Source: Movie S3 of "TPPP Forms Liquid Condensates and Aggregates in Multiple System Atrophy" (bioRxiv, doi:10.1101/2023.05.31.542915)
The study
The authors study TPPP (tubulin polymerization promoting protein), a Golgi outpost marker in oligodendrocytes, the myelin-making cells of the brain. They use purified protein, cultured cells and human brain tissue to examine its physical state in health and in Multiple System Atrophy.

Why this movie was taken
It is a FRAP (fluorescence recovery after photobleaching) test of a living primary rat oligodendrocyte, immunopanned from P6-P8 pup cortex, electroporated with TPPP-EGFP and imaged 12-16 h later. This cell was chosen because its TPPP-EGFP is filamentous; another movie covers cells with punctate TPPP-EGFP. Green is TPPP-EGFP, the only channel. Single panel, spinning-disk confocal, 37°C. Small circular regions are bleached with a 405 nm laser; the bleached spot is not marked in the two frames seen. The general protocol images before the bleach, then every 5 s for over 1 min; filamentous cells were followed for up to 10-15 min. The exact interval and duration of this file are unsure; no clock or scale bar is visible.

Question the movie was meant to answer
What happens to TPPP-EGFP fluorescence in the bleached region over time, when the protein is in the filamentous pattern?

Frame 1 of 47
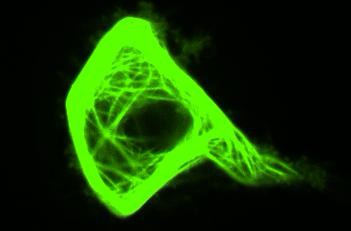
This oligodendrocyte has assembled its TPPP-EGFP into a filament network, probably by coating and bundling microtubules, though there is no tubulin label to confirm it. TPPP is known from other work to bind tubulin, promote its polymerization and crosslink microtubules. At Golgi outposts it helps seed microtubules far from the cell body, which supports myelin sheath growth. Here the protein is overexpressed, so heavy bundling may exceed what the native amount would produce.

A massive TPPP-rich band curves around the cell margin, as expected if stiff, crosslinked bundles bend against the cortex. Finer filaments cross the cytoplasm, and several converge on a point beside the nucleus, possibly the centrosome or another organizing centre. The nucleus largely excludes TPPP, and filaments splay into the cell's single prominent process.

Bleaching will destroy EGFP fluorescence in a small spot without removing the protein. Refilling would mean that unbleached TPPP exchanges with bound molecules or that filaments slide in; a lasting dark spot would mean TPPP is held tightly. No bleached spot is recognizable yet, so this is probably the baseline state. The peripheral band is saturated, so small losses or gains there could be hidden.

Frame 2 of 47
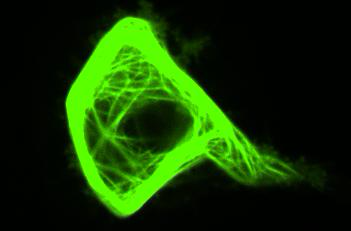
The filament network holds its architecture over this interval, while TPPP-EGFP fluorescence falls across the whole cell, by about 13% wherever the signal is not saturated. The same filaments cross at the same places above the nucleus, in the process and along the margin, so there is no sign of sliding or disassembly. Small gaps now show within the peripheral band, where less signal lets individual bundles separate from the saturation.

The convergence point beside the nucleus dims by the same fraction as the cytoplasm around it, and no spot with a circular edge appears, so nothing suggests that the bleaching pulse has arrived yet. A loss this even in one step is unlikely to be TPPP leaving the filaments. Imaging itself probably causes it: in other work GFP under repeated exposure enters a reversible dark state as well as bleaching permanently, which gives a fast early drop (PMC4169462). A slight focus change would look similar. This remains the baseline against which the bleach can be judged.

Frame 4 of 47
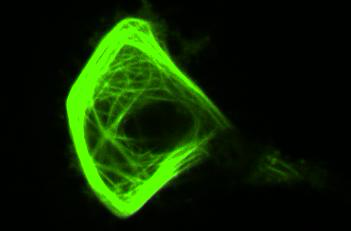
The bleaching pulse has now destroyed TPPP-EGFP fluorescence at the base of the process, where the marginal bundles converge. The loss is abrupt, arriving within a single frame step, and leaves less than a tenth of the earlier signal. What remains there is a faint haze with small dark holes, perhaps a little soluble TPPP around organelles, or light from outside the focal plane. The bundles fade into this dark gap, yet filaments farther out in the process remain in place and the cell body keeps its outline. The absence of visible recoil argues against the laser having severed the process; the TPPP and presumed microtubules are probably still there, unseen.

Dimming extends well beyond the gap on both sides. The fibres on the nearby side of the nucleus lose roughly three quarters of their signal and the filaments farther out in the process more than half, while the far margin stays saturated. Scattered laser light could explain this gradient, as could mobile TPPP bleached while passing through the spot. The newly resolved strands in the marginal band are existing bundles falling below saturation, not new assembly. Recovery cannot yet be judged; this is the starting point for measuring exchange.

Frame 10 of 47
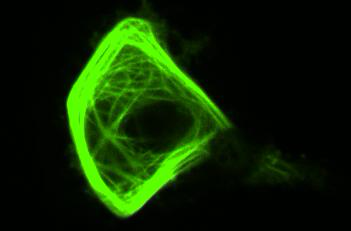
TPPP-EGFP signal is returning to the dimmed filaments bordering the bleached zone, while the gap at the process base stays almost dark. The marginal bundle leading to the gap brightens along its existing course to nearly twice its post-bleach level near its end, and the inner strands of the opposite bundle and the fibres on the process side of the nucleus follow. The gain is small over the first few frames after the bleach, then jumps at frame 9, most strongly next to the gap. A longer pause before that frame could produce such a jump; the uneven rise argues against refocusing alone.

The pattern fits unbleached TPPP unbinding from richly labelled bundles and rebinding where EGFP was lost. It also fits EGFP that scattered light switched off only temporarily: GFP recovers from such dark states in other FRAP work without any protein moving (PMC4169462). The gap itself gains only about 2% of its loss. If intact filaments cross it, fast exchange should begin to reveal them, so either exchange is slow and the border recovery is partly optical, or the pulse damaged the binding sites.

The cell also pushes out a tiny TPPP-containing bump from the outer side of the marginal bundle, first visible at frames 8 to 9; a bleb or a small TPPP cluster could look like this. Filaments beyond the gap end no brighter than just after the bleach, showing no resupply yet.

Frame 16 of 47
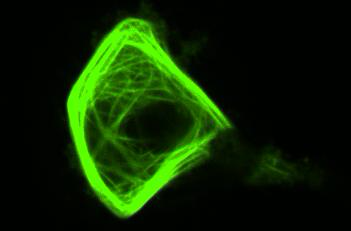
The filaments bordering the bleached zone go on regaining TPPP-EGFP signal: the end of the marginal bundle beside the gap brightens by more than a third over this interval, and the fibres on the process side of the nucleus by about a quarter. The bleached process base itself still holds almost no fluorescent TPPP. This contrast sharpens the bundle ends into an abrupt edge, with no regrowth across it and no retreat from it. In other cells, new plus ends of cut dynamic microtubules shrink quickly, whereas about half of cut long-lived microtubules stay stable at both ends (PMC9998657). The fixed ends here therefore fit intact but bleached filaments holding TPPP tightly, or cut filaments that crosslinking keeps from shrinking.

Meanwhile the far marginal band dims slightly and the hub more clearly, while both keep their course. TPPP may be redistributing toward the border, but imaging bleach and a focus change could explain these losses. Beyond the gap, the filaments lose contrast although the total signal there rises slightly, which fits slight defocus or a little TPPP becoming diffuse. The small bump on the outer side of the marginal bundle persists for most of the interval, then vanishes within one frame, so it is either a bleb that collapsed or a small body that left the focal plane.

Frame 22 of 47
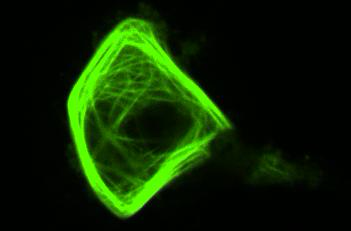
The TPPP network is close to static, and the bleached process base still shows no clear refilling. A freely diffusing protein of this size would normally spread into such a gap within seconds. Only a weak haze lies there, a tenth or less of the original brightness, and it does not grow over this interval. Any soluble TPPP-EGFP is therefore probably a small pool that has already equilibrated, with most of the protein bound to filaments, although out-of-focus light could contribute to the haze. The bundle ends beside the gap keep their positions, so neither growth nor sliding carries labelled TPPP across. This still cannot separate tight binding on intact filaments from cut filaments held stable by crosslinking.

The border recovery is levelling off: the fibres on the process side of the nucleus and the bundle end beside the gap gain only a few per cent more. The marginal band thins slightly as its signal drops, and the fibres around the hub and under the nucleus become fainter and softer. Those fibres keep their paths, so imaging bleach with slight defocus is likelier than disassembly.

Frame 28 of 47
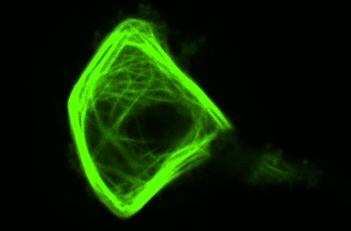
The TPPP network stays essentially locked in place, and the bleached process base remains dark with no measurable refilling. Labelled TPPP fails to enter from either side: the bundle ends at the cell body keep the same edges, and the dim filaments farther out in the process persist as a separate island without spreading back toward the gap. Retention on both sides strengthens the case that most TPPP is bound with slow turnover, though a cut or blocked passage across the gap would also keep the two pools apart.

The marginal band loses a little more signal, exposing more of its parallel bundles, while the bundles keep their course; ongoing imaging bleach explains this without disassembly. The fibres around the hub and under the nucleus are still traceable and no fainter than before, so their earlier softening was probably focus rather than loss of filaments. Small shifts among the finest of these are too slight to call growth or shrinkage.

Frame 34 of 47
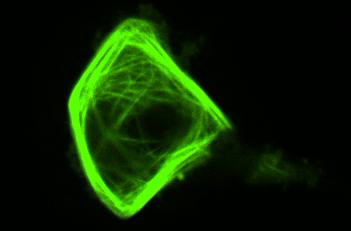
The oligodendrocyte again pushes out a small TPPP-containing bump on the outer side of the marginal bundle leading toward the bleached process base, almost exactly where one appeared and vanished before. It emerges at frame 30 and becomes rounder and more distinct, so it is not flicker. Recurrence at one place favours a membrane bleb or short protrusion where the cortex has locally given way, perhaps from light stress or the bundle pressing outward. A tethered vesicle or TPPP cluster moving through focus would look similar without a membrane label. If it is a bleb, its signal would mean that some TPPP can still move with the cytoplasm.

That mobile fraction remains too small to refill the process base, which stays dark with the same bundle ends beside it. The border fibres hold the signal they regained. The fibres around the hub fade by about a fifth while keeping their paths, again fitting defocus or imaging bleach better than disassembly.

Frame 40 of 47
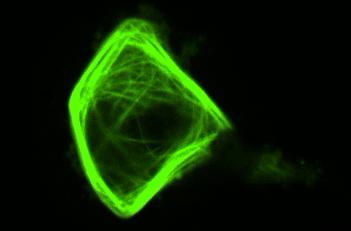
The TPPP network keeps its architecture and the bleached process base still gains no clear signal, so the lack of exchange now extends through most of the recording. The labelled bundle ends beside the gap hold the same edges, and the faint filaments farther out in the process remain isolated. That fits TPPP bound with very slow turnover, but a cut or blocked passage would look the same.

The small bump on the outer side of the marginal bundle loses most of its signal within the first frame or two, leaving a faint nub against the bundle. Such reversal fits a bleb retracting, but a vesicle or TPPP cluster leaving focus fits equally well, so the bump is weak evidence for mobile TPPP. Fibres at the hub and across the nucleus soften or sharpen slightly while keeping their paths, more like focus variation than filament turnover.

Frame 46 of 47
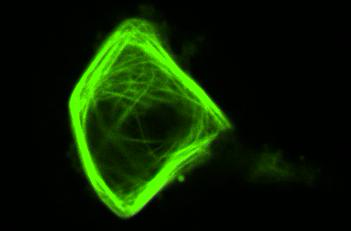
The oligodendrocyte pushes a small, round TPPP-containing body out from the faint nub on the marginal bundle, the third time a bump has risen at nearly this spot. It rounds up over the first two or three frames, separates slightly from the bundle, then stays beside it with only small shifts. Such repeated emergence at one place makes a re-inflating bleb or a tethered membrane vesicle more likely than simple loss of focus. Its signal suggests that a little TPPP can leave the filaments or already sits in the nearby cytoplasm, although a bleb cannot be told from a TPPP cluster without a membrane label.

The bleached process base still shows no clear refilling as the recording nears its end, and the bundle ends beside it have not moved. Outer filaments in the process dim slightly further without resupply, probably from imaging bleach or defocus. TPPP inside the bleached zone therefore behaves as largely immobile, with the caveats that the bleach may have cut the path and that the bordering fibres did regain signal earlier.

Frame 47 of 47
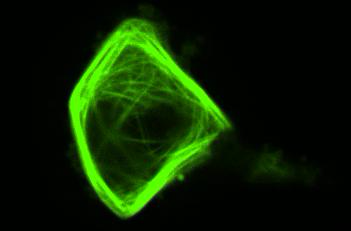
The TPPP network ends the recording essentially unchanged: the bleached process base is still dark, the bundle ends beside it keep their edges, and the filaments farther out in the process remain a dim, separate island. Across the whole movie, then, filamentous TPPP-EGFP shows no lasting recovery in the gap. Its faint haze rose slightly early on and is now back near the level just after the bleach, which fits protein held on stable, crosslinked bundles with little soluble reserve.

The bordering fibres behaved differently: by the middle of the recording they had brightened two- to threefold from their post-bleach level, then levelled off. Either TPPP exchanges appreciably on those fibres, or EGFP there was only switched off temporarily by scattered light. Because nothing labelled ever clearly crossed the gap, damage to the filaments or the passage by the pulse remains possible; a tubulin or membrane label would settle this.

The small round body beside the marginal bundle dims slightly and sits a little closer to it, with faint signal between them. This one-frame shift fits a tethered bleb or vesicle, but is too small to show retraction.

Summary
This oligodendrocyte holds TPPP-EGFP on a filament network, probably bundled microtubules: a thick band bends around the cell margin, finer fibres meet at a hub beside the nucleus, and others enter the single process. Times are frame numbers, because the interval is uncertain. Between frames 3 and 4 the bleach removed over nine tenths of the signal at the process base and strongly dimmed the fibres on both sides. The bordering cell-body fibres then regained signal, slowly at first, with a jump at frame 9, and levelled off by about frames 22–28 at two to three times their post-bleach level. The process base stayed dark to frame 47, with bundle ends fixed beside it and filaments farther out isolated. The marginal band kept its course while dimming by about a sixth, and the hub faded to about a third of its post-bleach level, probably through focus drift plus imaging bleach. A small TPPP-containing body arose three times at nearly one spot on the marginal bundle (frames 9–15, 30–35 and 41–47). Overall, the network is nearly static, consistent with tightly held, crosslinked TPPP.

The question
TPPP-EGFP fluorescence in the bleached process base shows no lasting recovery. Its faint haze regains only about 3% of the loss by frame 16 and is back near the post-bleach level by frame 47, with the same sharp bundle ends beside it. In the companion movie of a punctate cell, bleached process tips regain roughly half their loss within about six frames, although the two frame intervals may differ. The movie answers what the fluorescence does clearly, but explains why only partly. Slow exchange of TPPP bound to intact filaments, or packed into aggregates on them, fits; the pulse could also have cut filaments or blocked the passage. The bordering fibres recover much more than the gap. TPPP exchange could do this, but so could EGFP returning from a reversible dark state, and a changed sampling rate can make such recovery jump (PMC4169462). Whole-cell dimming, early saturation, the unmarked bleach region and the uncertain interval prevent a recovery rate from being estimated.

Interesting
The border recovers while the gap does not, with an abrupt edge between them. If TPPP exchanged freely, intact filaments just inside the edge should brighten too. So either the pulse destroyed binding sites or filaments there, or the border gain is largely optical and TPPP is immobile on both sides. I am confident of the contrast, not the cause. Repeating the bleach in fixed cells would expose the optical part.

The bundle ends at the gap neither grow nor shrink from frame 10 to 47. If the pulse cut these filaments, TPPP may protect severed microtubules; about half of cut long-lived microtubules in other cells stay stable at both ends (PMC9998657). If not, TPPP simply stays bound. A tubulin label, or the same bleach at lower power, would separate these.

The small body beside the marginal bundle recurs at nearly one place. It could be a bleb inflating repeatedly under light stress, or a tethered vesicle or TPPP cluster crossing focus. I favour a bleb only weakly. A membrane dye, faster z-stacks and unbleached controls would decide.

